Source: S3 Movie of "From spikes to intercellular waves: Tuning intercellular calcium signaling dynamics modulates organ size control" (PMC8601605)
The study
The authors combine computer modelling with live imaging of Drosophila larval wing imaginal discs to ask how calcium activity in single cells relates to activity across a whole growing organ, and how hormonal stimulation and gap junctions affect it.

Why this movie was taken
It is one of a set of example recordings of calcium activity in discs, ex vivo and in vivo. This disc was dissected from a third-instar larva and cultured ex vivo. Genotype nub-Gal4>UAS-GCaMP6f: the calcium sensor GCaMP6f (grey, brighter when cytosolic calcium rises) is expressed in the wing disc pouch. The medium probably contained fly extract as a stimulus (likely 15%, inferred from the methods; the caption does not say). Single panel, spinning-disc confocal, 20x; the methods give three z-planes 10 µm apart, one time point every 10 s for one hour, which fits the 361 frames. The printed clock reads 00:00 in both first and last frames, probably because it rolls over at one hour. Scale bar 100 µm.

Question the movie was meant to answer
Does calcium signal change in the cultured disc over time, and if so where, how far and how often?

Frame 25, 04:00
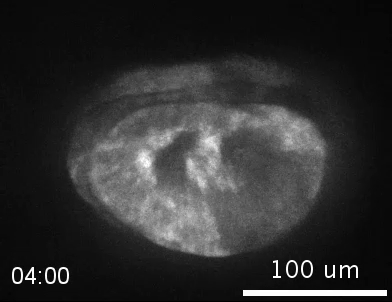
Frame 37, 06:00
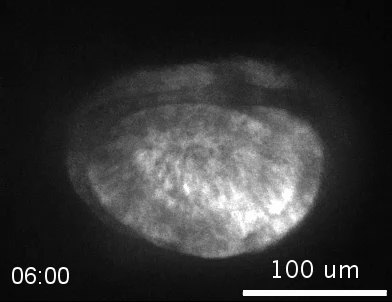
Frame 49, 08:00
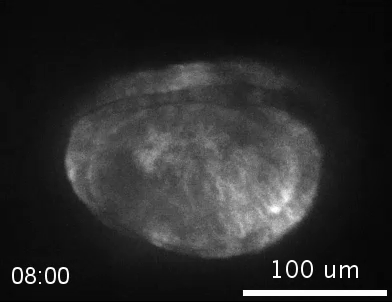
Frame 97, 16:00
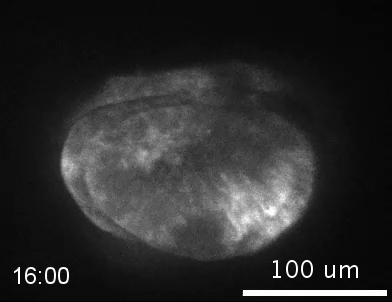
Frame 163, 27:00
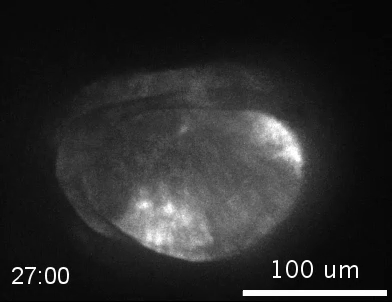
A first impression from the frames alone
Recurrent pacemaker patch repeatedly stops at the same straight line, which looks anatomically fixed. Seen: the marginal patch has a sharp, nearly straight flank, roughly perpendicular to the rim, at 03:20, 25:40, 27:00, 34:10, 41:00, 48:00 and 60:00. In the close-ups it stays at nearly the same tissue position apart from slow drift of the disc, although rest time and the previous wave's path differ. Cells that start often lie on one side and cells that finish last lie on the other. Inherited refractoriness should move the edge as activation history changes, so a fixed element seems likely, with refractoriness added. Inference: a compartment boundary (possibly anterior-posterior) with a step in excitability, receptor level or gap-junction coupling. No boundary marker is present, and the line is crossed in every wave, so it would be a slow zone and not a wall.

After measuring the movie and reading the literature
Repeating calcium patch edge moves; fixed line unproven
In one cultured fly wing disc a calcium patch re-lights near the same place on the rim in eight of eight waves, and its sharp edge, which looks fixed in still pictures, moved onward in ten of ten measurable pictures, although three of the eight waves paused briefly in the same general area.

Tests that the fixed-line claim needs and that could not be run: a compartment marker, dye transfer, one-sided knockdown. Not run: a local rest-time test and a simulated sampling null. The registration test that was run went mainly, but not wholly, against the claim.

Every six to nine minutes this wing pouch is swept by calcium. In 8 of 8 waves a patch lights on the rim opposite the fold, with a crisp, almost straight flank, starting with an SD of about 10 um. There are no duplicate frames and few saturated pixels. The patch is real.

The stop is not. With the outline traced in every frame and registered to about 1 px, the flank had moved on by 6-33 um within 40 s in 10 of 10 measurable named frames. In an analysis without the affine fit, 6 of 8 waves advance linearly over 49 um at 0.44-0.84 um/s, and the average flank shifts steadily with time since onset. On the rim the steepest delay scatters with SD 15 um and does not align between waves (p 0.117, n 7). The opposite, fold-side flank does align by the same test (p 0.005 and 0.002).

Evidence the other way matters. Three of 8 waves (2, 4, 7) pause on the rim between arcs 170 and 210, wave 7 for 80 s. Eight of the ten named positions lie within 14 um. In the deeper band the delay profiles align weakly (r 0.26, p 0.004; peak alone p 0.067), and the longest dwell starts at arcs 170-190 in 6 of 8 waves. A weak, broad slow zone therefore stays possible, at about 25%.

What is seen is a recurrent origin, an advancing flank, and fronts from the upper and right margins closing on lower right last. That can put early and late cells on opposite sides without a line. The cause of the pauses, refractoriness or a local difference in excitability, is untested, and nothing here locates the anterior-posterior boundary. All counts are from one disc.

Of four other movies, only the Galphaq disc could have shown such a flank, and no obvious one was seen by eye. Fig 1, Fig 2 and the passages read in the source paper describe no such line and use randomly placed initiators. PMC5317010 already reports waves that restart near one location within a disc and are confined by pouch borders; PMC4980486 shows a wave stopping at a coupling-deficient clone. What might be new is only the weak slow zone, which needs a marker and many discs.

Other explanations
1) Weak, broad fixed slow zone near arc 170-200 (about 25%). For: three paused waves, deeper-band alignment p 0.004, 6 of 8 longest dwells, clustered named frames. Against: rim p 0.117, spread 9-15 um, flank moves on within 40 s in 10 of 10.
2) That zone is the anterior-posterior boundary (about 5%, within rival 1). For: near the bottom midline, where the boundary would roughly run (Fig 1A). Against: no marker; position not sharp to a few cells.
3) Inherited refractoriness: may contribute to the pauses; local rest time was not measured, so neither supported nor excluded.
4) Artefact of display, repeats or drift (under 2% for the patch); drift is real (right rim moves about 30 px) but was handled in two ways.
5) Fold-side flank as the truly recurring edge (about 75%, separate claim): p 0.005/0.002, next to the rim notch; ordinary, because pouch borders and folds are known to limit waves.

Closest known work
PMC5317010 (opened) is nearest: same tissue and fly-extract stimulus; waves in one disc often restart near the same location, which varies between discs, and pouch borders and folds stop waves. This covers the recurrent patch and the fold-side edge. Left as new: only a possible weak slow zone inside the pouch, unproven. Its printed pouch speeds (15.4-18 um/s) are far above mine (0.32-0.84 um/s); I did not resolve this. PMC4980486 (opened by keyword): a wave stops at an inx2 mutant clone edge, and small bursts travel at 0.51 um/s, comparable to its waves and to mine; a clone, not a wild-type line. PMC8024891 (opened by keyword): membrane potential differs across the anterior-posterior boundary; no wave data in the passages read. PMC8601605 (source, opened): random initiators.

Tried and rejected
First outline ran into the printed scale bar and was replaced. A steepest-gradient flank finder jumped to bright texture inside the patch (arcs 224-237) and was not used; threshold timing replaced it. Other-movie kymographs were unregistered and the S4 outline was misplaced, so S4 gives no measurement. Two searches for the wing-disc calcium decoding study and a Hedgehog link found no directly relevant open paper. Not run: simulated phase-sampling null, local rest-time test, amplitude-step test. Not possible here: compartment marker, dye transfer, one-sided knockdown.

